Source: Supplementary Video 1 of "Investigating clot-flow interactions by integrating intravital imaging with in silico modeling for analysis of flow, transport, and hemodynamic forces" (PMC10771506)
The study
The authors combine intravital confocal imaging of clots, formed after laser injury of mouse cremaster muscle arterioles, with automated segmentation and computer simulation of blood flow (IVISim). They use one wild-type and one diYF mouse data set; diYF mice carry two tyrosine-to-phenylalanine substitutions in the αIIbβ3 integrin.

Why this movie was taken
It is the diYF case (stated in the frames), linking the imaged clot to simulated loading. Panel a: CD41 fluorescence (platelets, the solid clot; grey) with the segmented boundary in red. Panel b: clot area (axis labelled "Volume", µm²) and aspect ratio against time; dots with smoothed lines, full curves always shown, red vertical line marking the current time. Panel c: surface-averaged flow-induced stress (µPa), computed rather than measured, against normalized volume (V/V0); points accumulate, and their yellow-to-red colour probably encodes time (not stated). Images 0.55 s apart, 300 frames, about 165 s. No scale bar.

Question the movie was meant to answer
How do the size and shape of the clot change over time, and how do they relate to the computed flow-induced stress?

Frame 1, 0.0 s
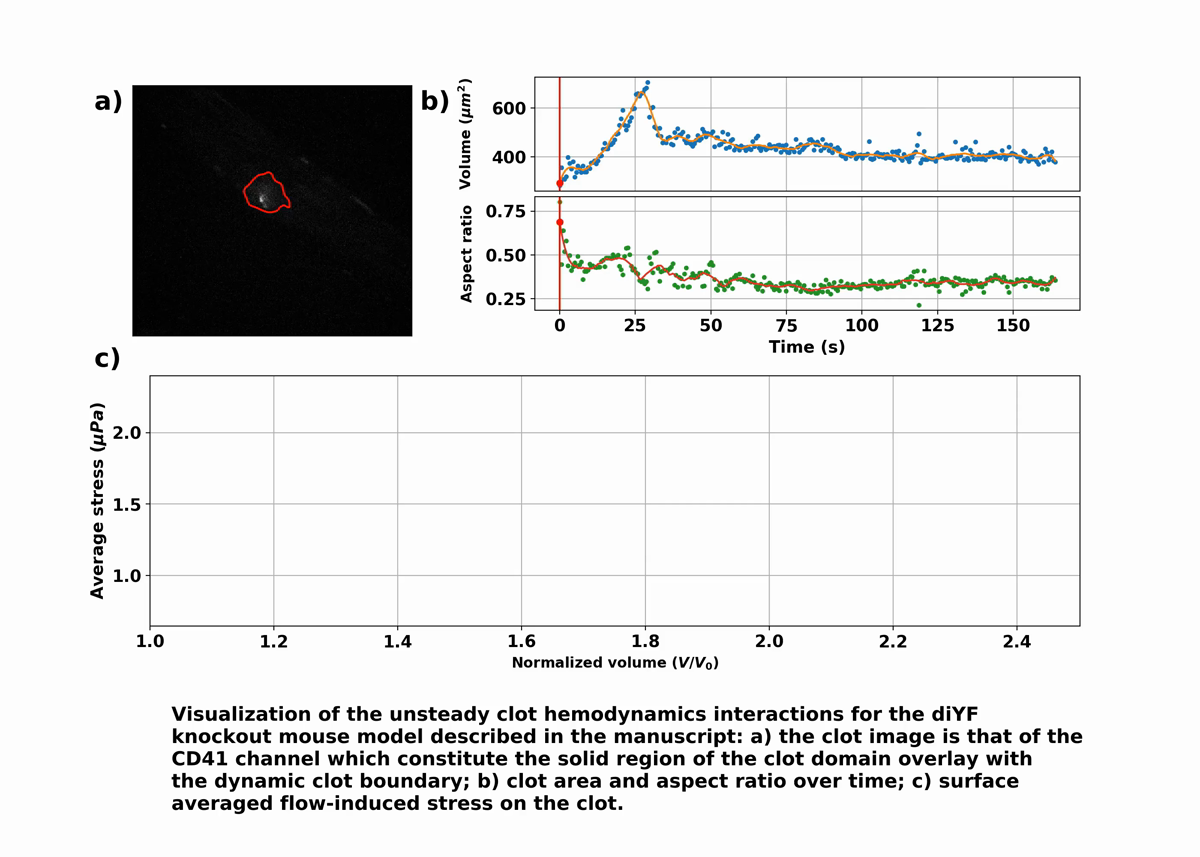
Platelets are starting to build a plug on the wall of a laser-injured arteriole in a living diYF mouse. In this injury model, platelets are known to be captured by von Willebrand factor and exposed matrix, then activated by thrombin, ADP and thromboxane. Activation switches integrin αIIbβ3 into its high-affinity form, so fibrinogen can bridge neighbouring platelets. Bound integrin then signals back inward through tyrosines in the β3 tail, engaging the actomyosin machinery that tightens and stabilises the plug. diYF swaps those two tyrosines for phenylalanine, so platelets can still aggregate, but in other work they pack loosely, retract poorly and shed more easily. The CD41 label marks the αIIb subunit of this same integrin, so it reports platelet mass, not activation.

The experiment probes how a poorly consolidating clot and the blood flow shape each other: flow brings platelets but also drags on them, and a growing plug changes that drag.

For now the clot is small, just under 300 µm², and fairly compact (aspect ratio near 0.7). CD41 is faint except for one bright focus, probably the first few adherent platelets, so the boundary drawn around them is uncertain. No stress value has been plotted yet.

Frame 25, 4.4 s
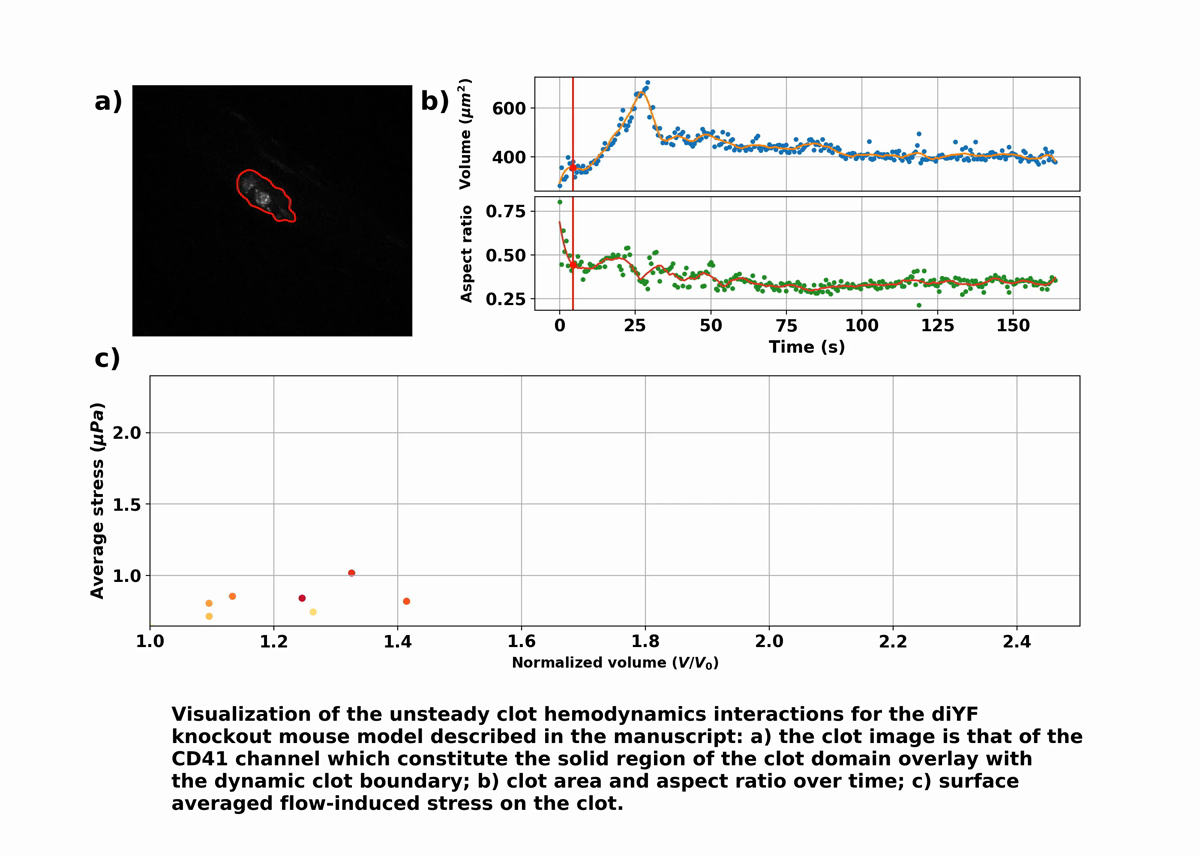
The young plug is gaining platelets and stretching along the arteriole. The CD41 signal, one focus at the start, is now a patch of several foci. Its long axis runs parallel to the faint transient streaks, which are probably platelets carried past in the flow. The smoothed area rises from just under 300 to about 350 µm², while the aspect ratio falls from about 0.7 to 0.45, most steeply in the first two seconds.

New platelets probably stick mainly at the ends of the plug, where flow also drags loosely held cells along the wall. A tail at one end extends and shortens repeatedly, which could be weakly tethered platelets, but the dim edge also makes the boundary flicker.

Computed stress is low, about 0.7–1.0 µPa, with no clear dependence on size yet. At nearly the same volume (about 1.25 V₀), the newest value slightly exceeds the first, so shape may matter too. The newest point is always the darkest, supporting colour as time.

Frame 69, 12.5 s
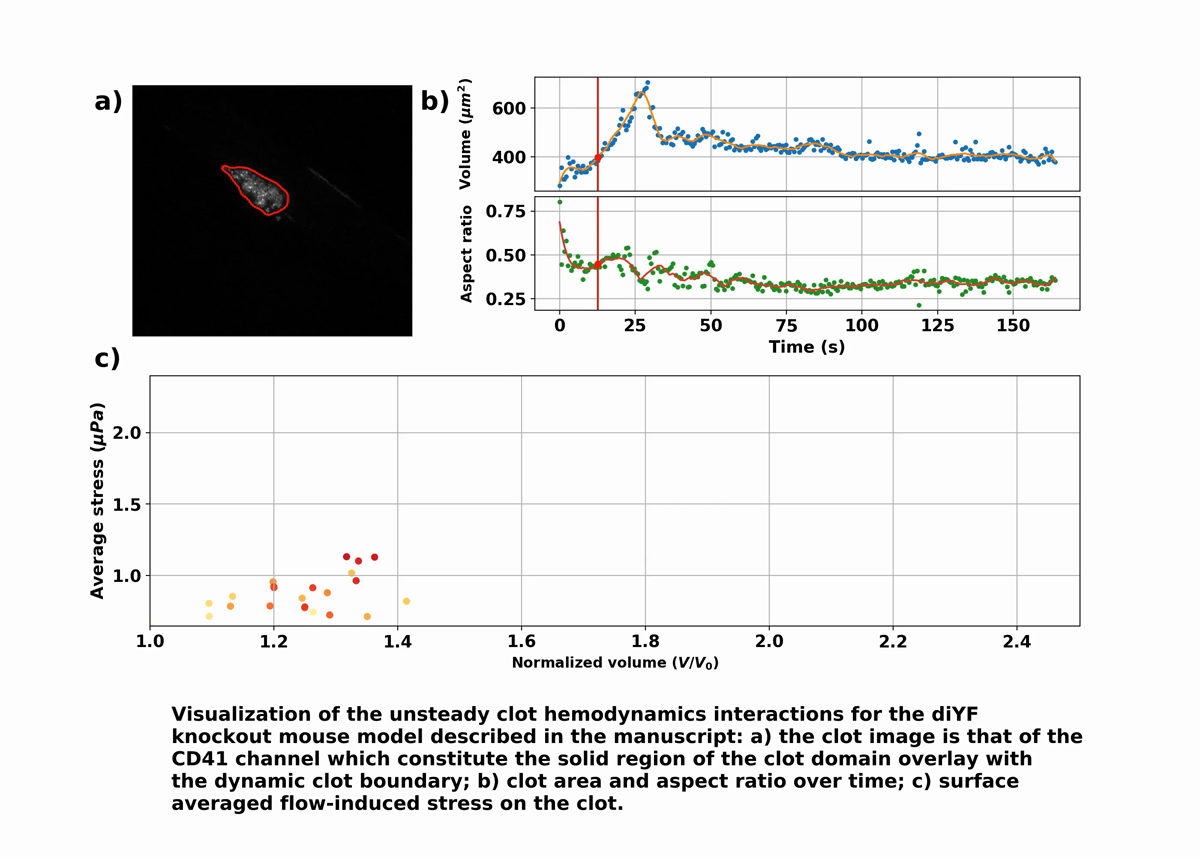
The plug first fills in, then starts to expand. Until about 9.7 s its smoothed area stays near 350 µm² and its aspect ratio near 0.43, while CD41 spreads from a few foci into a brighter, grainy mass filling most of the outline. Platelets are probably packing into gaps and stacking on one another, so mass rises before area does. This weakens my earlier suggestion that they stick mainly at the ends.

Area then climbs to about 395 µm². ADP, thromboxane and thrombin, trapped between the packed platelets, may now be activating arrivals faster than flow removes them. The earlier tail is gone and a taper has formed at the opposite end. Flow direction is not shown, so whether it lies upstream is unclear.

Computed stress reaches about 1.1 µPa at 1.32–1.36 V₀, against about 0.7 µPa earlier at 1.35 V₀. Size alone therefore does not set the load; plug shape, or how far it projects into the flow, probably contributes.

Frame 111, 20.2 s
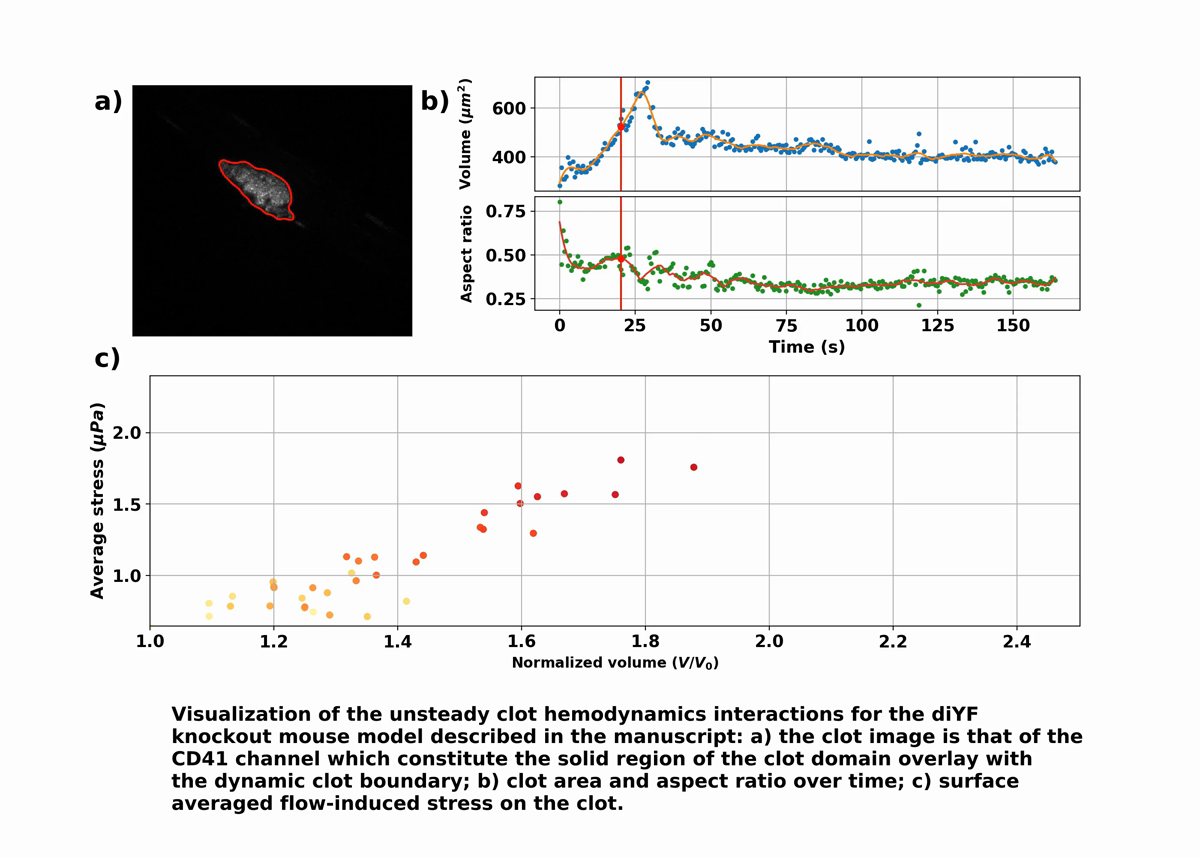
The plug is now growing quickly, both outward from the wall and along the vessel. Its smoothed area climbs almost steadily from about 395 to 520 µm², while the aspect ratio edges up from 0.44 to 0.48, so it widens slightly faster than it lengthens. The tapered end fills out and CD41 stays grainy throughout, which fits recruitment over much of the surface. Locally released ADP and thromboxane are probably activating αIIbβ3 on arriving platelets, a step diYF largely spares. Loose packing could also add area, but CD41 cannot separate the two.

Computed stress now rises with size, from about 1.1 to nearly 1.8 µPa by 1.88 V₀. A wider plug probably projects into faster flow and narrows the lumen, raising shear. Size thus matters more than the early points suggested, although near 1.6 V₀ stress still spans 1.3–1.6 µPa.

A small tail comes and goes at the end opposite the former taper, possibly weakly held platelets, but no shedding is evident.

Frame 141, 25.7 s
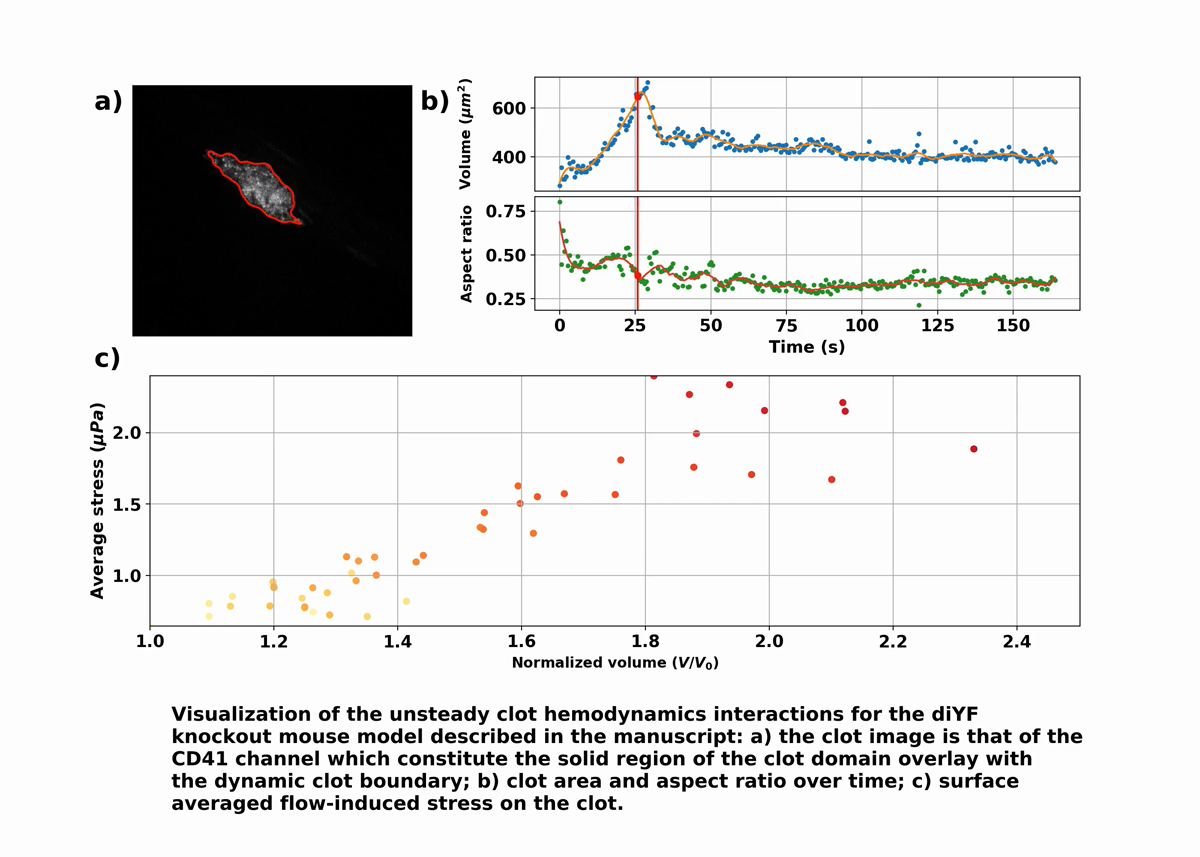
The plug keeps gaining area, but loosely held ends come and go before it becomes drawn-out: smoothed area climbs from about 520 to 645 µm², while the aspect ratio falls from 0.48 to 0.38. The former tapered end pushes out an extension at 20.9 s that is gone by 21.6 s, leaving a blunt plug. A small clump then sits just beyond the opposite end, which carried the tail. It stays for about a second, so it is probably tethered rather than passing in the flow, and that end extends to a point near it at 23.8 s. The other end lengthens again only at 25.3–25.7 s. Drag may be stretching loosely held platelets, which weak diYF retraction would permit, but recruitment at the ends would look similar.

Computed stress reaches at least 2.4 µPa, the top of the axis, at only 1.81 V₀ near 22.4 s, when the plug is blunt, then falls to about 1.9 µPa at 2.33 V₀ as it elongates. Growth therefore no longer raises average stress. A slimmer plug probably obstructs flow less, and thin ends in slow near-wall flow would lower the average.

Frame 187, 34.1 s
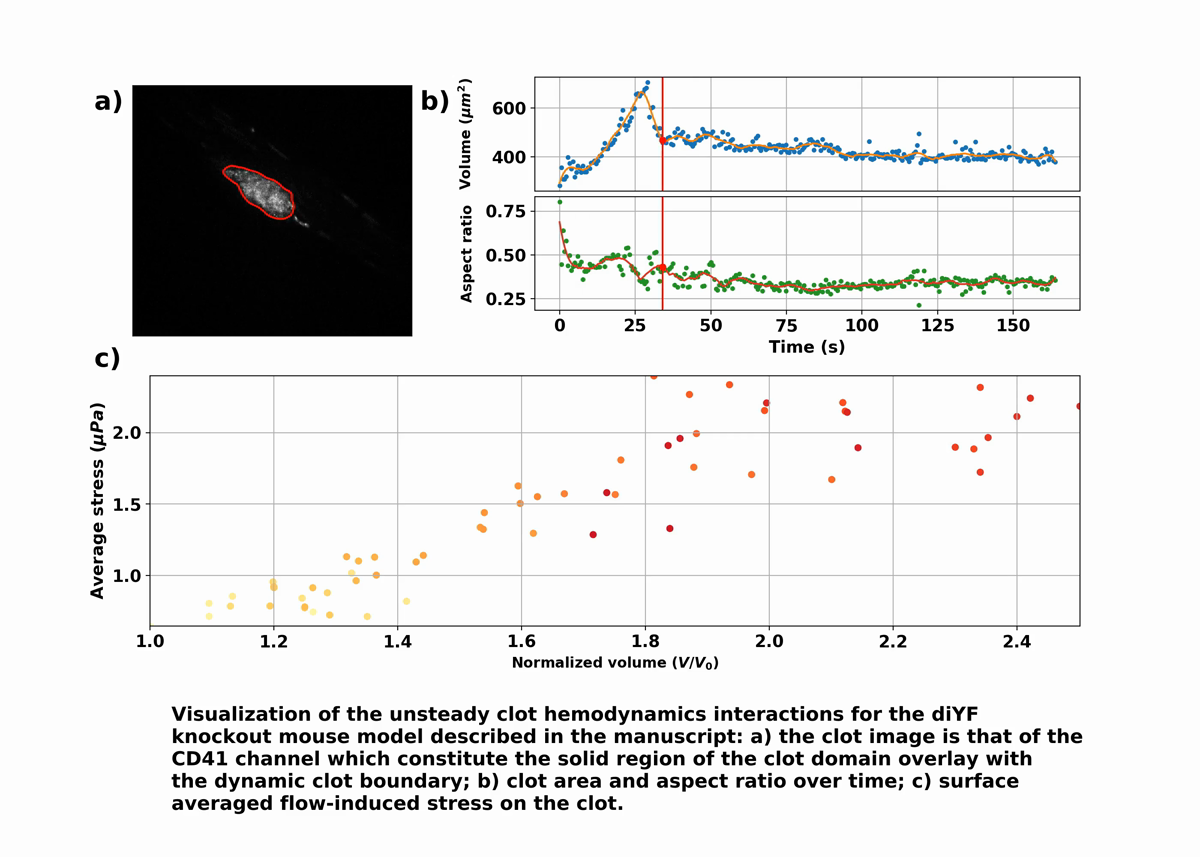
The plug stops growing and abruptly loses about a third of its area, most likely because flow strips loosely held platelets from its ends. Smoothed area peaks near 670 µm² around 27–28 s, then drops to about 465 µm². Before the loss, one end extends into a tail nearly 20 µm long, advancing at about 4 µm/s. That is far slower than the passing platelets, so platelets still holding one another are probably being dragged along the wall, which makes this the likelier downstream end. The tail is gone at 29.7 s, re-forms at 30.8 s and is lost again by 31.2 s. At the other end a brief lobe disappears by 30.8 s, leaving a beaded CD41-positive strand that persists and is probably still tethered.

The shorter plug is blunter, with aspect ratio recovering from about 0.36 to 0.43. Shedding fits weak αIIbβ3 outside-in signalling in diYF, but shrinkage after rapid growth also occurs in non-occlusive thrombi generally (PMC13004377), and no intact fragment is clearly seen leaving. Some contraction is possible, since the remaining body is compact.

Computed stress returns to 2.1–2.3 µPa near 2.4–2.5 V₀, so the earlier decline looks more like a noisy plateau. It then falls with size to about 1.3–1.6 µPa near 1.7 V₀: a smaller plug bears less load, which would favour survival of what remains.

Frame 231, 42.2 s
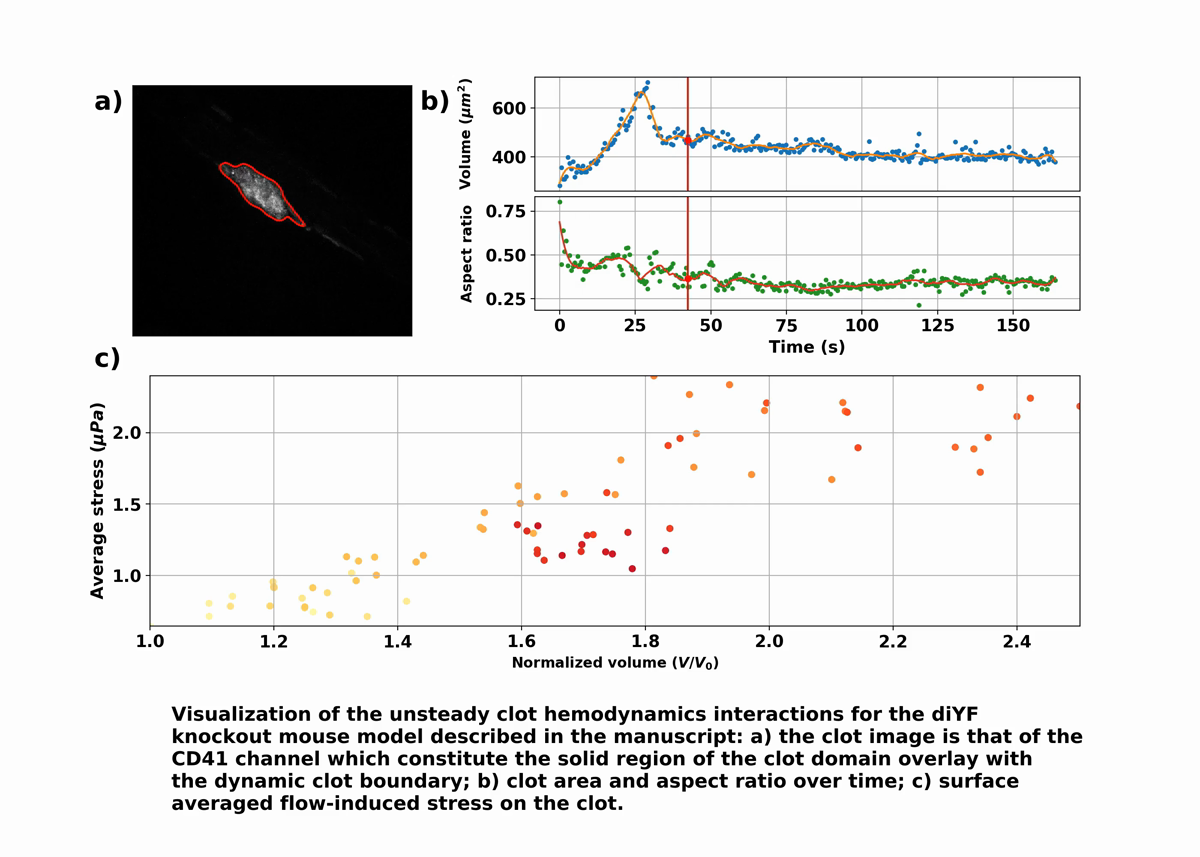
The plug has stopped its rapid loss and settled into a balance in which platelet arrival and departure roughly match. Its smoothed area holds near 465–480 µm² and the grainy, CD41-bright body stays in place, so the platelets left after the collapse are probably the better-anchored ones. αIIbβ3 can still hold this core together, although a steady area does not show that it is contracting.

The end bearing the strand remains unsettled. A thin tail joins the outline at 38.2 s, drops out, and returns at 42.2 s; at 40.9 s a small clump lies farther out. Flow may be stretching and shedding weakly held platelets there, but passing platelets and flickering segmentation could look similar. These tails also contribute to the aspect ratio's fall from 0.43 to 0.36.

Computed stress now clusters at about 1.05–1.35 µPa between 1.6 and 1.84 V₀, mostly below the 1.3–2.4 µPa at similar sizes during growth. The load thus depends on the plug's history: a slimmer remnant probably obstructs flow less than the blunt growing plug did.

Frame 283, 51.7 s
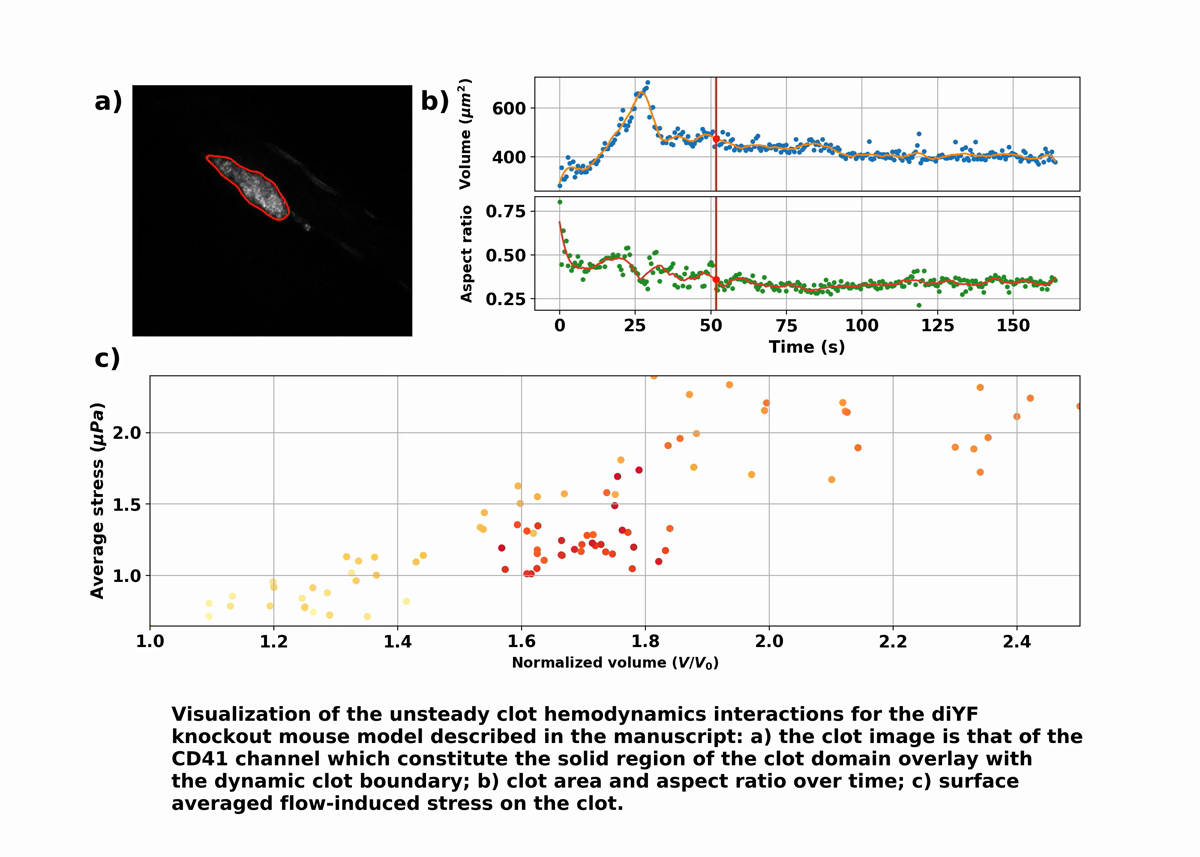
The plug's anchored core holds while its margins keep remodelling. The tail at the strand-bearing end is gone by 44.4 s, rejoins the outline at 47.7–48.0 s and drops out again by 48.4 s, so this fringe still comes and goes. Smoothed area rises only to about 495 µm² near 48–50 s before returning to about 475 µm², so platelet gain and loss nearly balance. A small CD41-positive clump sits just beyond this end from about 49.5 s and keeps its place to 51.7 s, so it is probably tethered. The flank facing the lumen swells at 49.9–50.6 s and is flat again at 51.0 s; the opposite end then draws out into a taper, through new adhesion or stretching of loosely held platelets.

Computed stress stays mostly at 1.0–1.3 µPa, even at 1.82 V₀ when the tail is counted, then jumps to 1.5–1.7 µPa at 1.75–1.79 V₀ with the flank swelling and is back to 1.2 µPa at 1.57 V₀ by 51.7 s. A bulge into faster flow therefore loads the plug, while a thin tail barely does. It revises my history argument: the remnant can return to growth-phase stress at the same size, so its current shape probably matters more than its past.

